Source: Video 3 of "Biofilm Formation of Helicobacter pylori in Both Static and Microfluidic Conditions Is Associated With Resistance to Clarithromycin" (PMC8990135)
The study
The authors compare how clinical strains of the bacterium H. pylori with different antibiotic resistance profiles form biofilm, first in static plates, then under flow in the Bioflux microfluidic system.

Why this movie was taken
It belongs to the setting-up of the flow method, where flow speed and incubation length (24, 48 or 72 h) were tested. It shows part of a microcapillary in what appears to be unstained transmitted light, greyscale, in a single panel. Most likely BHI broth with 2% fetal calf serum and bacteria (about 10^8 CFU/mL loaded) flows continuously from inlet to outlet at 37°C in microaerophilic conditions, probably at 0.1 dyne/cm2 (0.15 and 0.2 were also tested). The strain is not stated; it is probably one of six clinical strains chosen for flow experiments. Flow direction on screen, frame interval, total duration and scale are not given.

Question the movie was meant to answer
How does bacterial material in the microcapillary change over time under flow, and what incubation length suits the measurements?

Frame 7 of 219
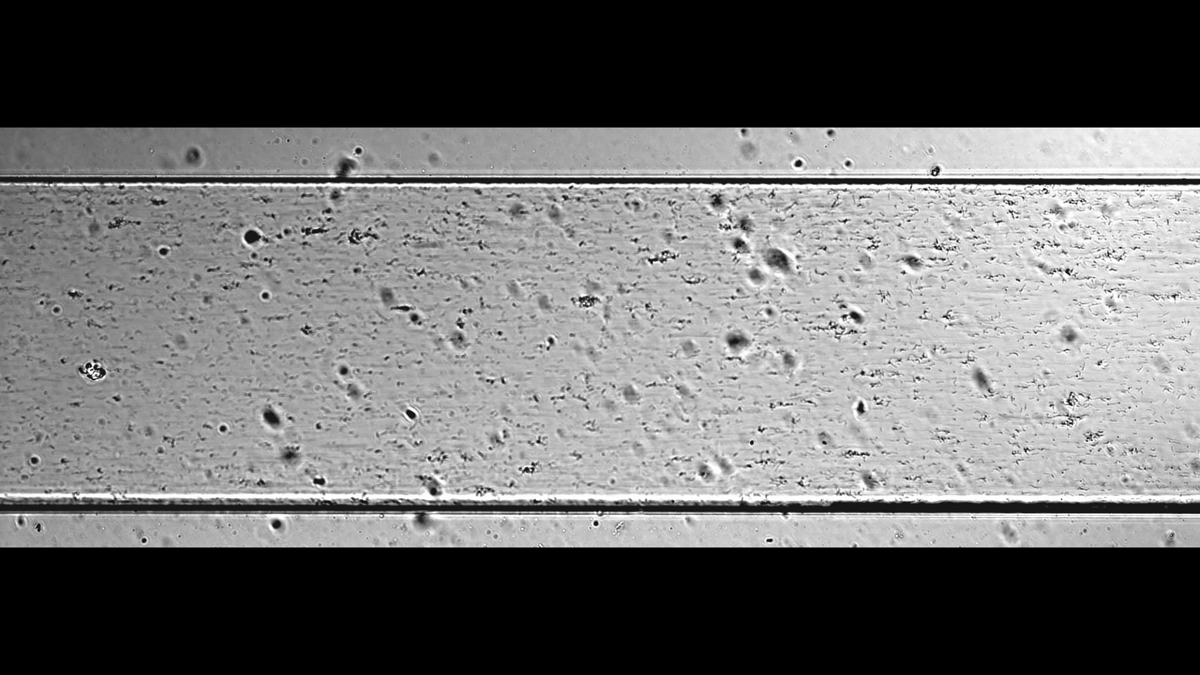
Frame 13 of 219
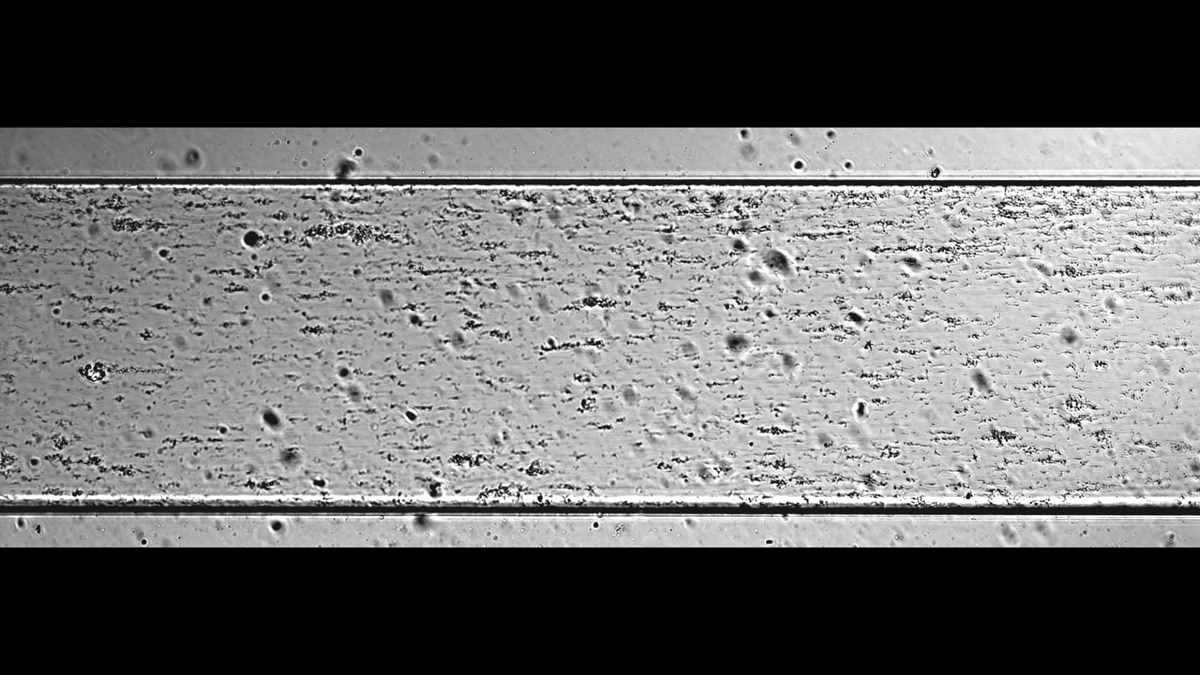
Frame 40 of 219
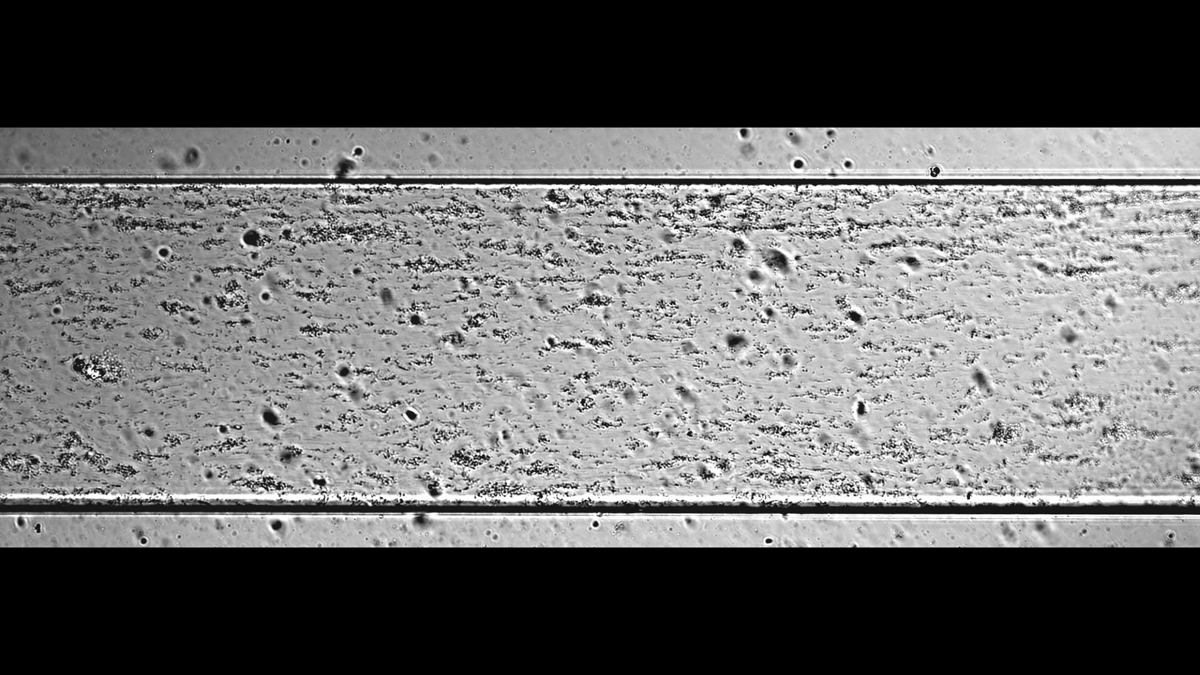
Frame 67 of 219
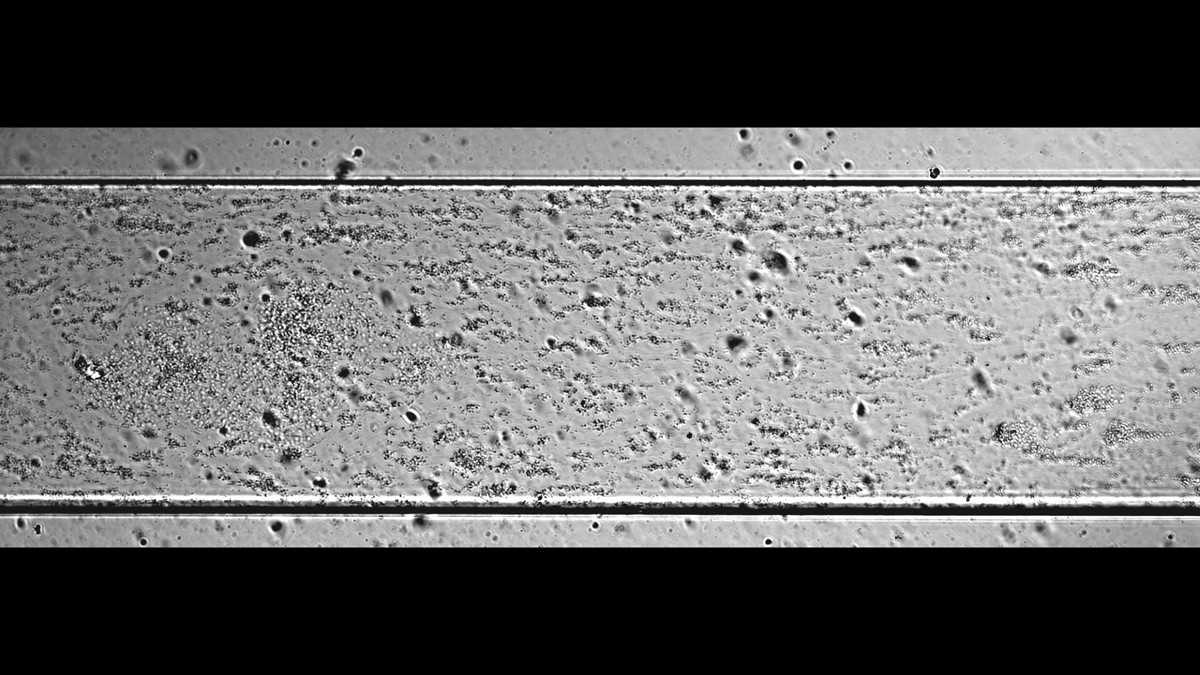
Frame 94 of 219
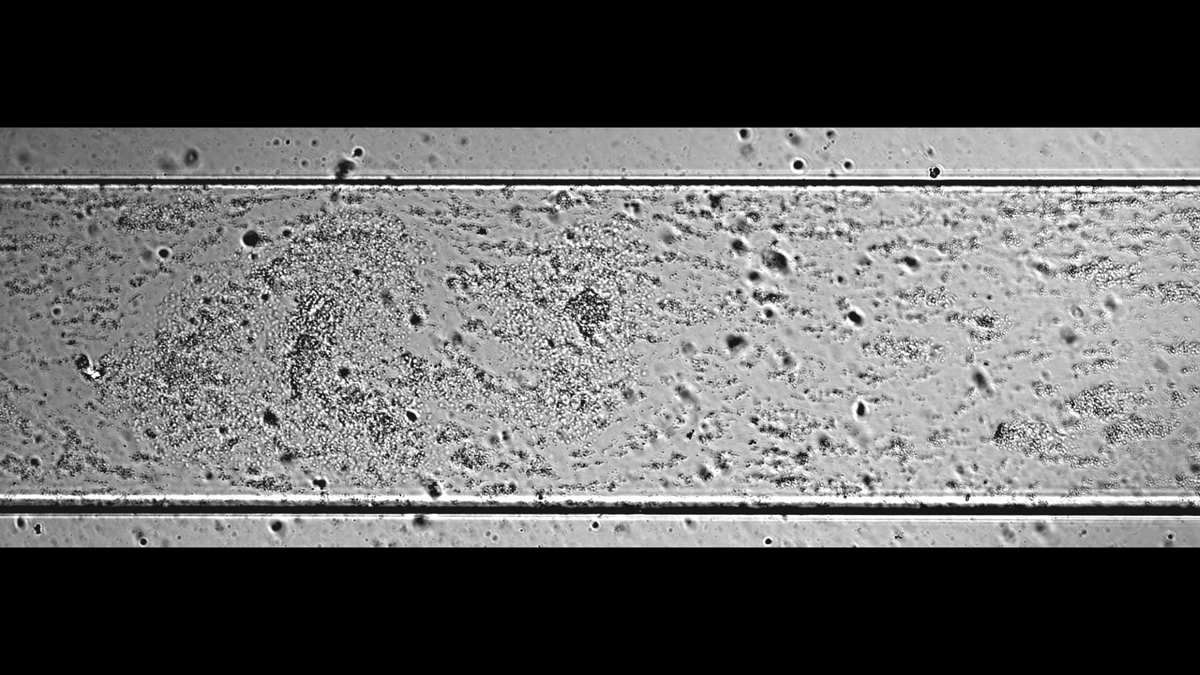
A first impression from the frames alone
Re-exposed floor does not recolonise as the fresh floor did. H. pylori covers bare floor quickly between frames 4 and about 20, but floor cleared by frame 97 stays sparse through frame 142, over a longer run of exposures. Either the cells or the surface have changed. Possibilities are fewer suspended cells, later cells that adhere poorly (for example coccoid forms), residue on the floor that blocks attachment, or early capture during a loading step that later stopped. If adhesion is history-dependent, a single detachment event could set biomass for the rest of the run. The notes record the lack of refilling but not this contrast.

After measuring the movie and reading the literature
Peeled floor refills slowly; capture had already fallen
In three of three movies, stomach-ulcer bacteria pumped through a tiny channel covered clean floor quickly but barely refilled floor from which film had peeled, and because settling on open floor had already dropped at least twelve-fold before the peeling, elapsed time explains much of this and damage to the peeled patch is not needed.

Suspended cells, flow rate and adhesiveness were not recorded, so this report can say when and where settling fell, but not why.

When a fresh channel is fed with Helicobacter pylori, its floor fills quickly. In Video 3 midline coverage rises from 0.1% to 43% between exposures 2 and 7 (each exposure is held for three frames). At exposure 33 part of the film has gone; coverage is 21%, and only 28% fourteen exposures later. Poor refilling follows four of four large detachments in three of three long movies. The first reader's contrast is real, though clearing is partial and refilling slow, not absent.

Was the peeled patch spoiled? Some floor was never covered and serves as a control. Twelve exposures after sloughing, at sites more than 5 px from biomass, cleared and never-covered floor had gained 2.1 against 1.8% in Video 3, 1.5 against 0.2% in Video 2, and 0.4 against 0% in Video 4. Cleared floor is not worse in three of three movies. Never-covered spots may, however, be poor sites from the start, and I have no location-matched test.

Had settling already fallen? More than 6 px from biomass, fresh floor gained 36, 46 and 51% in six exposures in Videos 3, 2 and 4. By exposures 10-16, before any large slough, gaps gained 2.9, 2.0 and 0.6%, a fall of 12- to 90-fold. At 12 px the fall is larger but rests on few pixels.

Time is not the whole story. At 6 px a further 3- to 13-fold fall coincides with the slough, and Video 2's gaps rebound to 10.5% late in its plateau before dropping to 0.8%. Loss of neighbouring clusters that seed or shed cells probably contributes. Focus drift gives false gains of 1-3% at loading and at most 0.08% later, too small to make the contrast.

The likeliest main cause is fewer adherent cells arriving, through clumping, settling or ageing. The Methods describe continuous flow of bacterial suspension, and bacteria-free flow gave no increase, which fits dependence on supply. This is inference. Coccoid conversion was not established, because the shape measure failed on frames where rods are visible. Conditioning of the whole floor cannot be excluded.

The paper reports sloughing and rejects long runs for it; its flow figures show 24 h endpoints. Variable or absent regrowth after loss is known in S. aureus. What remains new is the three-way comparison of fresh, cleared and never-covered floor in H. pylori: modest, and mainly a caution for the assay. Counting cells in the outflow and reloading fresh cells onto sloughed floor would decide the cause.

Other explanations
1. Loss of seeds, shedding neighbours or local recruitment at the slough: about 20% as main cause, likely contributory. For: the further 3- to 13-fold fall at >6 px and higher gain near biomass than far. Against: capture had already fallen 12- to 90-fold at >6 px.
2. Residue or altered surface on the peeled patch: about 7%. Against: cleared floor is not worse than never-covered floor in 3 of 3 movies. Limit: the comparison sites may be intrinsically poor.
3. Less adherent (aged or coccoid) arriving cells: about 20%, one branch of the best explanation. For: curved rods early, mostly dots later; share of small objects with aspect ratio >2 is 0.48-0.50 at exposures 3-10 and 0.34-0.36 at 21-45. Against: exposures 1-2 score only 0.47 and 0.41 although rods are visible, so the measure is confounded by dust and focus; biofilm and planktonic SS1 cells were both about 80% coccoid.
4. Whole-floor conditioning, flow change, or denser early supply: about 15% together, untestable here. Methods describe continuous suspension flow, but no concentration or flow record exists.
5. Focus or display artefact: about 3%; the loading-step control is 1-3% against 37-55% on fresh floor.

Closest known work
Nearest: PMC12844980 (opened in passages). S. aureus coverage in microfluidic flow is split into growth, exodus and regrowth, with no regrowth detected in several conditions; incoming planktonic cells are said to be able to contribute to regrowth. Same: sudden loss with or without refilling. Left as new: the H. pylori case, and the comparison of cleared floor with fresh floor and with never-covered floor, not seen in the passages read.
PMC8990135 (source; opened): same movies; reports sloughing and need for bacteria in the flow; not the refilling contrast in the passages read.
PMC6212823 (opened in passages): H. pylori SS1 at 3 days about 80% coccoid in biofilm and planktonic cells; no such re-exposure test in the passages read.
PMC8535051 (opened in passages): 72 h BioFlux with other species, flow debridement then antibiotics; a different question.
PMC10383686 (abstract opening only): E. coli adhesion depends on transport, including sedimentation, as well as adhesivity.

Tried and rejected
Coverage alone cannot separate re-exposure from elapsed time. Gain without a distance limit mixes settling with growth at cluster margins. The two-exposure entries in a check are zero by construction. The rod/dot shape measure was too blunt. My first draft said capture had "nearly ended" before sloughing; that holds only at >12 px, on few pixels, and was narrowed. Inlet exhaustion was considered but not used, since channel dimensions and refills are not given.

